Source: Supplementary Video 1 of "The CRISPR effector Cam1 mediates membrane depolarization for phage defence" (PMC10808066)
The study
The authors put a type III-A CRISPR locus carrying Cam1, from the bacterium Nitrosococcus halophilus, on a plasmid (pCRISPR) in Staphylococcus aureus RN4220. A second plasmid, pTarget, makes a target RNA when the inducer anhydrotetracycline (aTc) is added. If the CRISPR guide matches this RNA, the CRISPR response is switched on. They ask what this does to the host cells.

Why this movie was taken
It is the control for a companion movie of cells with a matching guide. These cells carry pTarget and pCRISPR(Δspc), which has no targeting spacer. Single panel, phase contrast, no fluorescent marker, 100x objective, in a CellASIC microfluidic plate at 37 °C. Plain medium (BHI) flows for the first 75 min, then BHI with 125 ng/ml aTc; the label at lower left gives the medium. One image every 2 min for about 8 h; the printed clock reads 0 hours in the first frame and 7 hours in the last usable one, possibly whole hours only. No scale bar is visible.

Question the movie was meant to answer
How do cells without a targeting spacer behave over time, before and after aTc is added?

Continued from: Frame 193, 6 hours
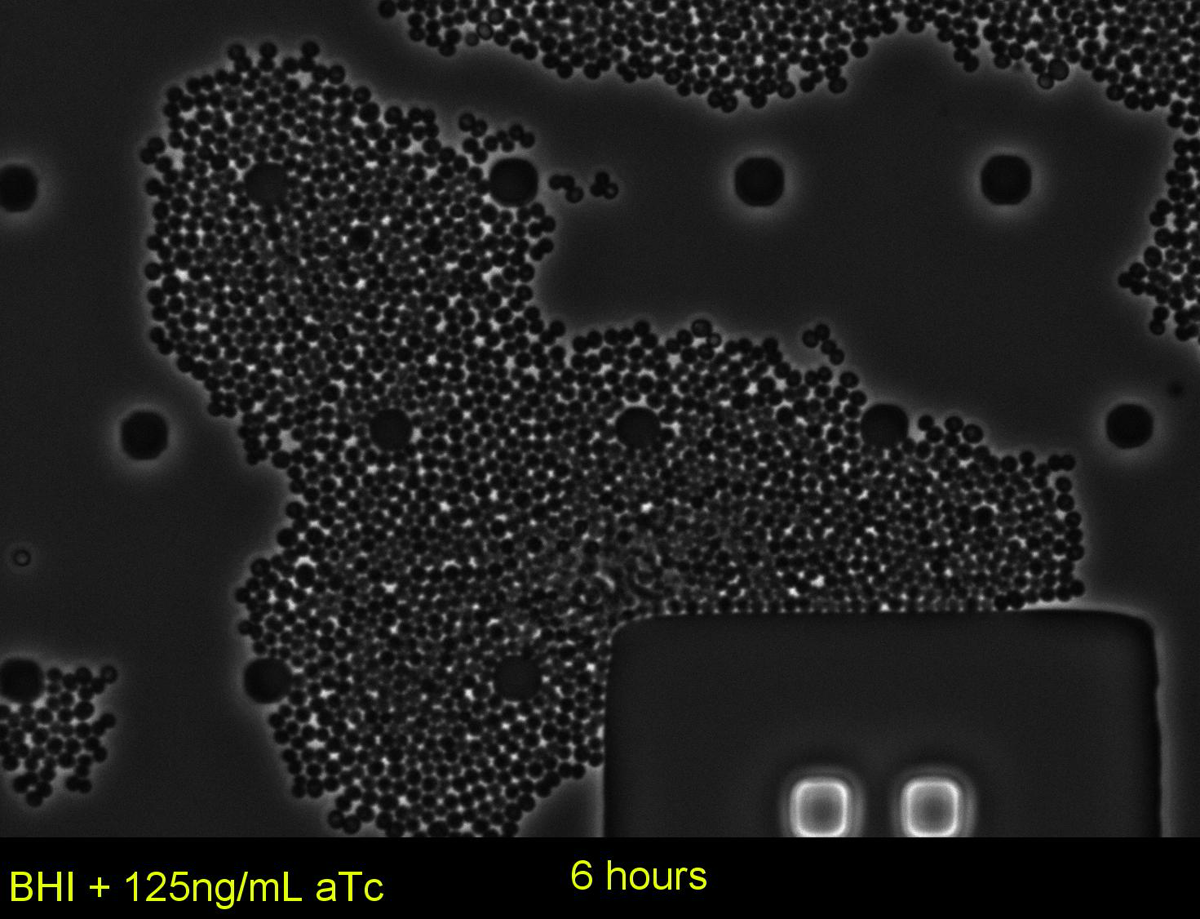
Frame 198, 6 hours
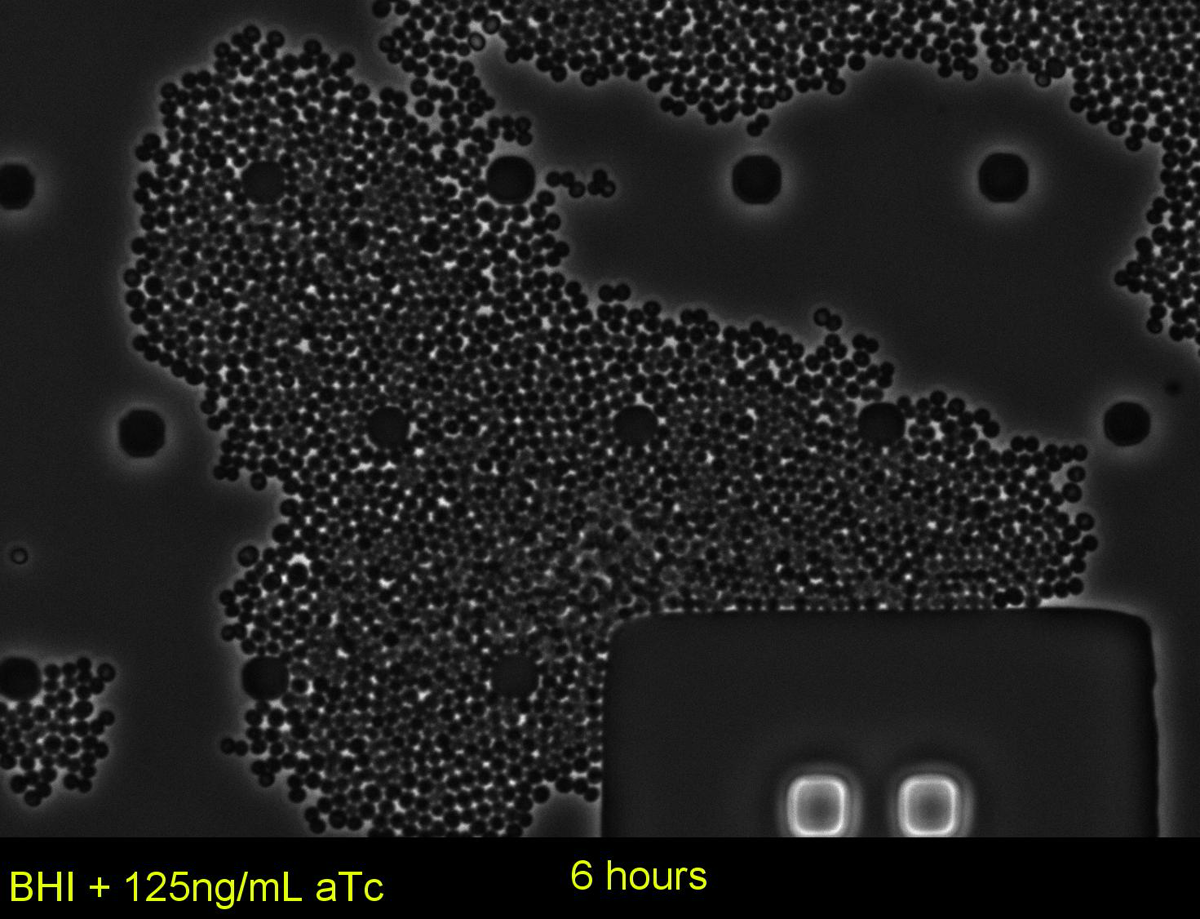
The cocci keep growing about five and a quarter hours into aTc, and the merged sheet now joins the upper-edge colony. The two margins converge beside the upper post over roughly ten minutes, with contact clear only at the end. Cells from both sides probably contribute, since both margins advance. The sheet's outer flank also bulges a cell width or two into open space, and the loose groups beside that post link into a chain.

Crowding is ordering the interior: cells line up in rows along the block wall, and a near-square lattice forms within the sheet. Confinement and slipping neighbours probably produce this, perhaps helped by changing division planes.

Near the block's corner, the bright swirls soften and more individual outlines return. This favours buckling and defocus over local lysis. Greyer cells meanwhile spread in the upper sheet without leaving empty areas. The isolated pale single remains undivided. Continued expansion again fits idle Cam1, although its activity is not measured here.

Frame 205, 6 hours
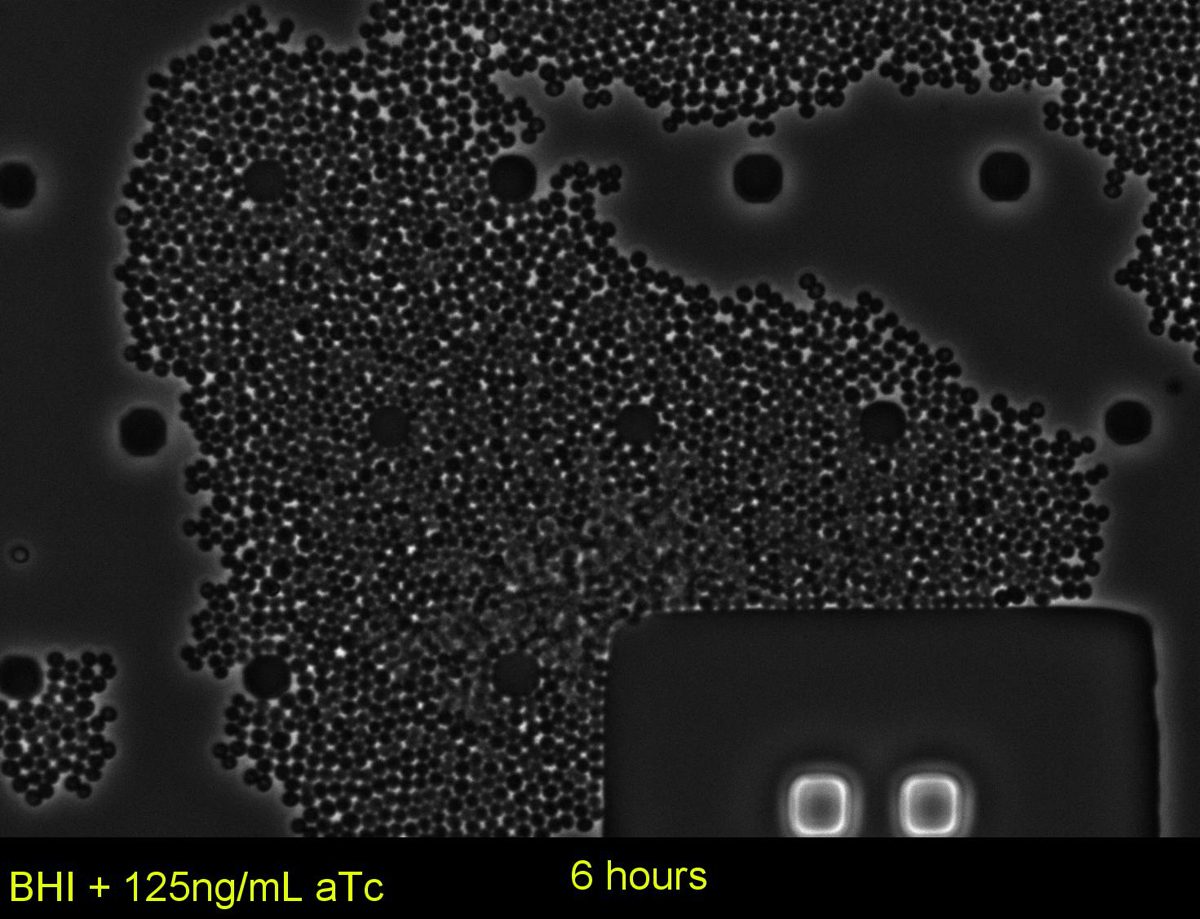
The cocci keep growing about five and a half hours into aTc, and division inside the fused sheet now mostly shows as outward flow at its edges. The flank facing the open channel advances fastest where it was indented: it fills the recess between two lobes by roughly two cell widths and nearly touches the post there, while the already convex lobe above moves little. The sheet also fills the notch beside the block, widens its junction with the upper-edge colony and reaches the short chain beside the upper post, which has itself gained a cell or two. Crowded cells probably slip toward whichever edge resists least.

Near the block's corner, the blurred patch persists and spreads toward the adjoining embedded post, so the softening in the last note was not recovery. By the end, a dark cell or two notches the corner of the block itself, the first sign that cells enter space the chamber wall had filled. Growth pressure is probably lifting an elastic wall or ceiling, which would also let cells overlap and blur. No empty area opens, but local damage cannot be excluded.

The isolated pale single stays undivided. Expansion without a lysis wave still fits idle Cam1.

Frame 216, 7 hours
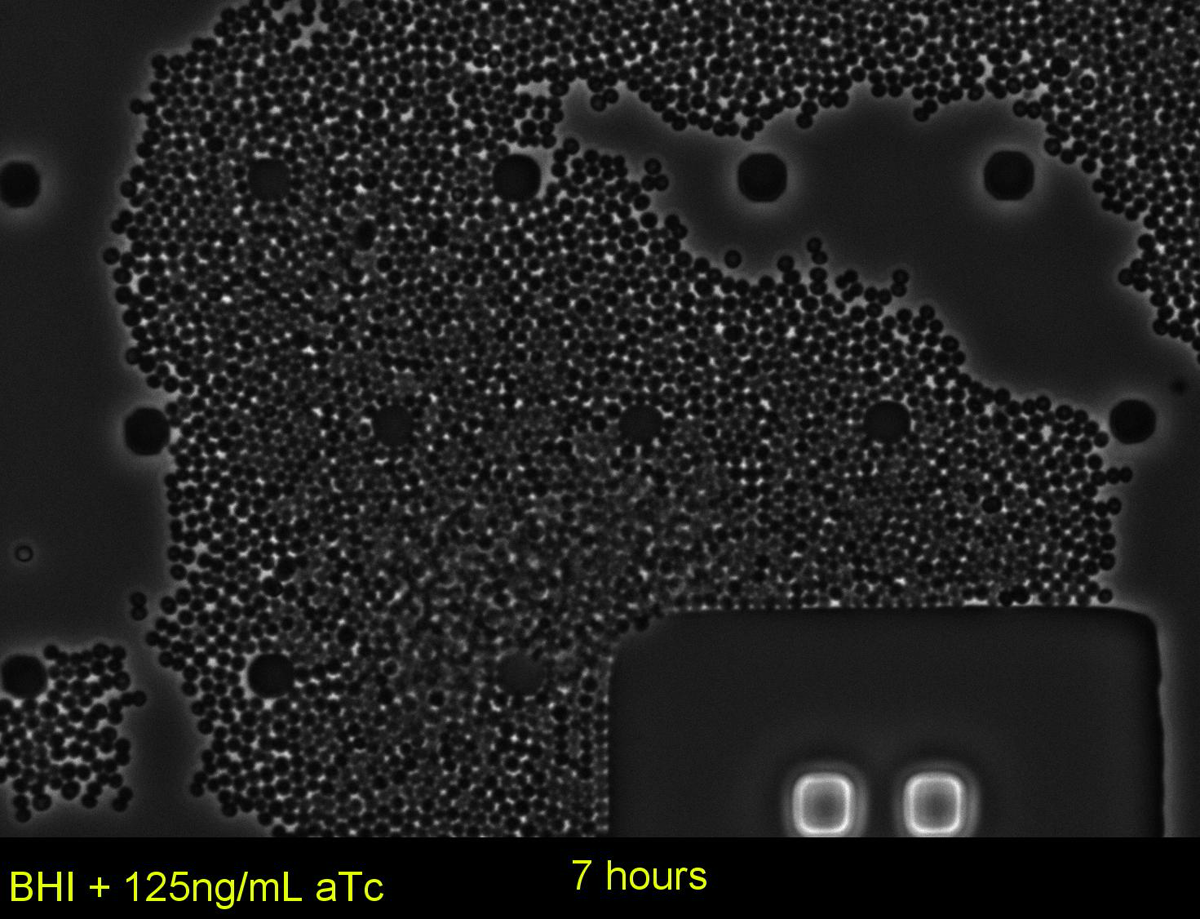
The cocci keep proliferating just short of six hours into aTc, and pressure from divisions inside the sheet still drives its margins outward. The open flank fills the recess between its lobes, presses against the post there and wraps further around the lower post, straightening a ragged edge. The colony at the neighbouring post also expands, so only a few cell widths separate it from the sheet. A pair appears in that gap at the end, probably shed from one of the two margins. Beside the upper post, the short chain noted earlier is absorbed into a broad wedge of cells.

At the block's corner, more dark cells wedge into the space the wall had occupied, and the corner's edge retreats by about a cell width. The blurred patch spreads from there toward the lower post and around the embedded one. Its outward growth from the most confined region, with the wall yielding and no empty holes, favours lifting and overlap under pressure, though local damage remains possible. Nearby cells keep neat rows along the block wall.

The isolated pale single has not divided. The population shows neither arrest nor a lysis wave, as expected with idle Cam1.

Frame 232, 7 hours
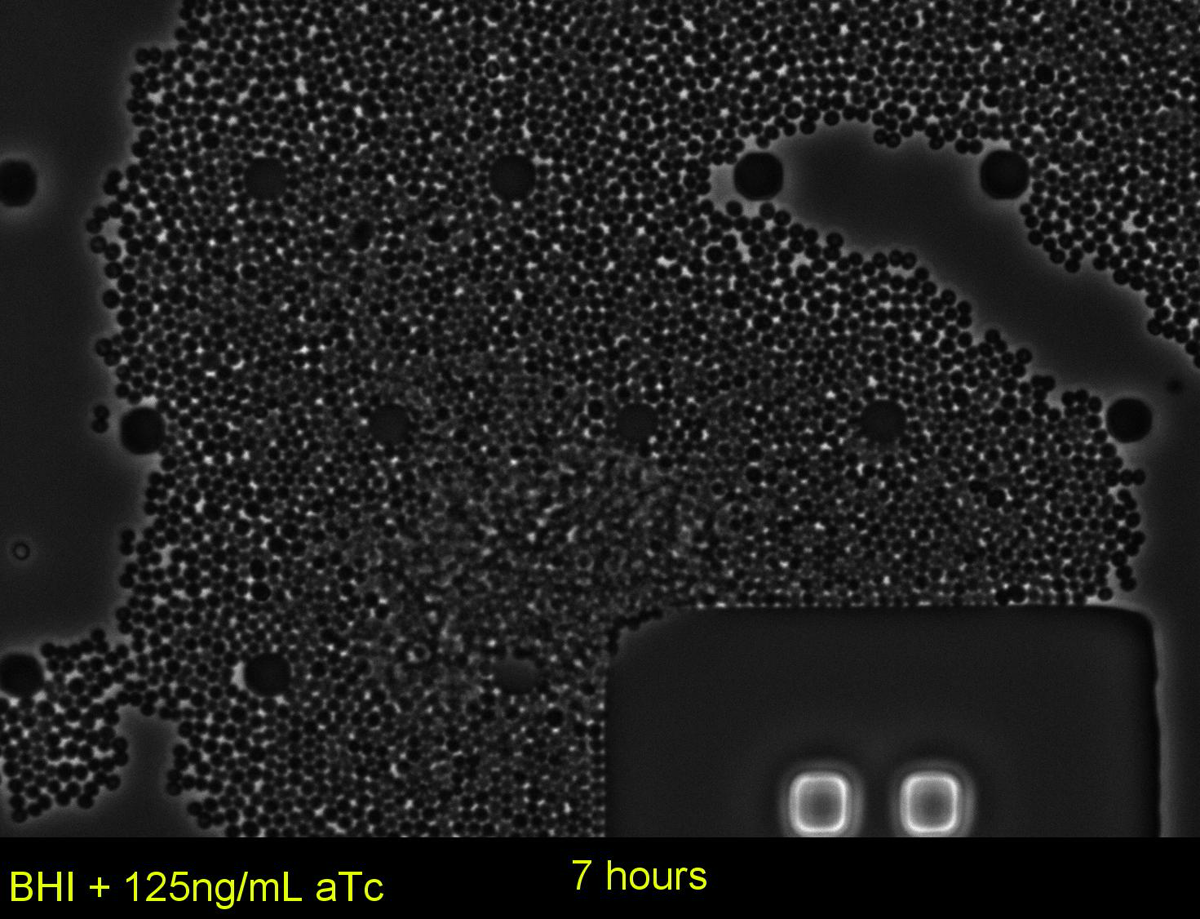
The cocci are still proliferating nearly six and a half hours into aTc, and the remaining open space is closing as growing margins meet. The fused sheet zips up the channel between itself and the upper-edge colony, starting at the narrow end beside an embedded post. Closure at that end is fastest over about ten minutes in the middle of the interval, then slows at the next post. Both margins advance, so division behind each front probably supplies the pressure while neighbours slip into the gap. On the opposite flank, cells bridge the gap to the neighbouring post's colony about where the loose pair sat, and the contact then thickens.

The blurred patch persists and reaches further toward the posts above it. A string of dark cells now lines the cut-off corner of the block, and cells begin to cover part of the embedded post beside it. That is hard to explain unless the chamber has been forced open there, so the blur is probably cells in more than one layer, though local damage cannot be excluded.

The isolated pale single remains undivided. Sustained expansion without widespread lysis shows that aTc with both plasmids still permits growth when no guide matches, consistent with idle Cam1.

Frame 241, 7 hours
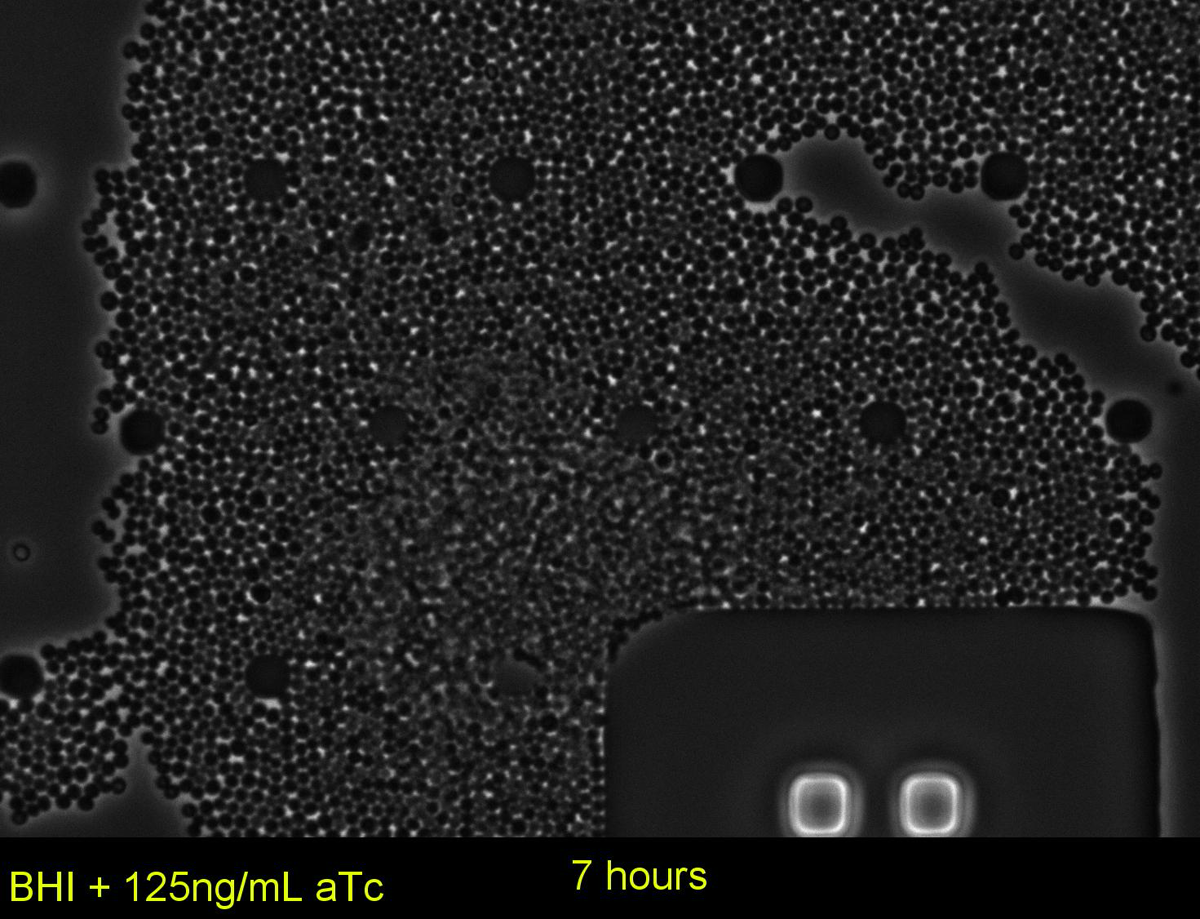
The cocci keep proliferating more than six and a half hours into aTc, and their growth now pinches the remaining channel between the sheet and the upper-edge colony. A lobe of the upper colony is pushed out between two posts while the sheet advances opposite it, leaving two narrow waists but no clear bridge. The sheet's side of the second waist moves about a cell width in some two minutes, too quickly for division alone, so stored crowding pressure probably made adhering cells slip. Cells also fill the pocket behind the upper post, where closure had slowed.

On the opposite flank, the margin advances, joins the loose pair beside its post and narrows the notch between the fused colonies. At the block's corner, cells lodge slightly deeper in the space taken from the wall and lie over part of the nearby embedded post. The blurred patch beside them persists without opening into an empty area; lifting and overlap remain likely, but local damage cannot be excluded.

The isolated pale single never divides. Otherwise, without a targeting spacer, the population sustains growth through induction, consistent with idle Cam1.

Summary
These *S. aureus* cocci carry a type III-A CRISPR locus with Cam1 but no targeting spacer. When a guide matches, Cas10 makes cyclic oligoadenylates that activate Cam1; here nothing should trigger it. At clock 0 hours the cells are sparse singles, pairs and threes. After little visible change, most begin dividing in plain BHI. They continue through the switch to aTc at 75 min without a visible pause. By 3 hours the wall trio has become a colony of over 30, a doubling time of roughly an hour. Daughters mostly stay attached and form flat patches. Division then pushes these patches together: several have merged at 5 hours, and one sheet links most of them at 6. By the end, more than six and a half hours into aTc, cells fill most of the field, leaving a narrowing channel and an open strip along one side. From 6 hours a blurred patch spreads from the block's corner, which the cells later invade. A few cells never divide.

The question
Cells without a targeting spacer grow and divide before aTc and keep doing so throughout exposure, with no arrest or lysis wave. The movie answers this clearly for population growth. In the companion movie with a matching guide, most clusters enlarge little after about 2 hours and one keeps growing slowly, yet none visibly lyses. Sustained growth, rather than absence of lysis, is therefore what separates the two. A related membrane effector, Cap1, also arrests *S. aureus* without killing it (PMC12642688). A subtle effect of aTc stays open: whole-field doubling takes roughly 50 minutes soon after the switch and about 60 to 80 minutes by 3 to 4 hours, but the plain-BHI baseline is short, overlaps possible lag, and has no uninduced parallel. Target transcription, cyclic oligoadenylates and Cam1 activity are not seen, so idle Cam1 is an inference. Blurring in the late sheet could hide local damage.

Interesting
1. Some cells fail to divide beside thriving ones, in different ways. The isolated lower-left pair has only about nine cells at 3 hours, while neighbours have dozens. Near the upper edge one cell swells to about one and a half times normal width and stays undivided, yet in the isolated group another enlarged cell finally splits within two minutes. A pale single that arrives near the left edge just after the switch never divides. Plasmid loss or burden, prior damage or a septation fault could explain this; the cause is unknown. Viability dyes, septum labels and plasmid-free cells would test it.

2. Crowding probably deforms the chamber. From 6 hours cells intrude into the block's corner, whose edge retreats by more than a cell width, and later cover part of a nearby post. Spacing between neighbouring cells elsewhere also falls by about a tenth from 4 hours to the end. Growth pressure may lift an elastic ceiling and let cells stack; tighter spacing could instead mean smaller cells. I am fairly confident of the deformation, less of its mechanics; focal stacks with a membrane dye would separate stacking from lysis.

3. Gaps sometimes close within about two minutes, faster than division alone allows. Stored pressure may overcome adhesion between cells. The speed is well supported, the mechanism less so. Faster imaging with cell tracking, and mutants with altered daughter separation or adhesion, would test it.

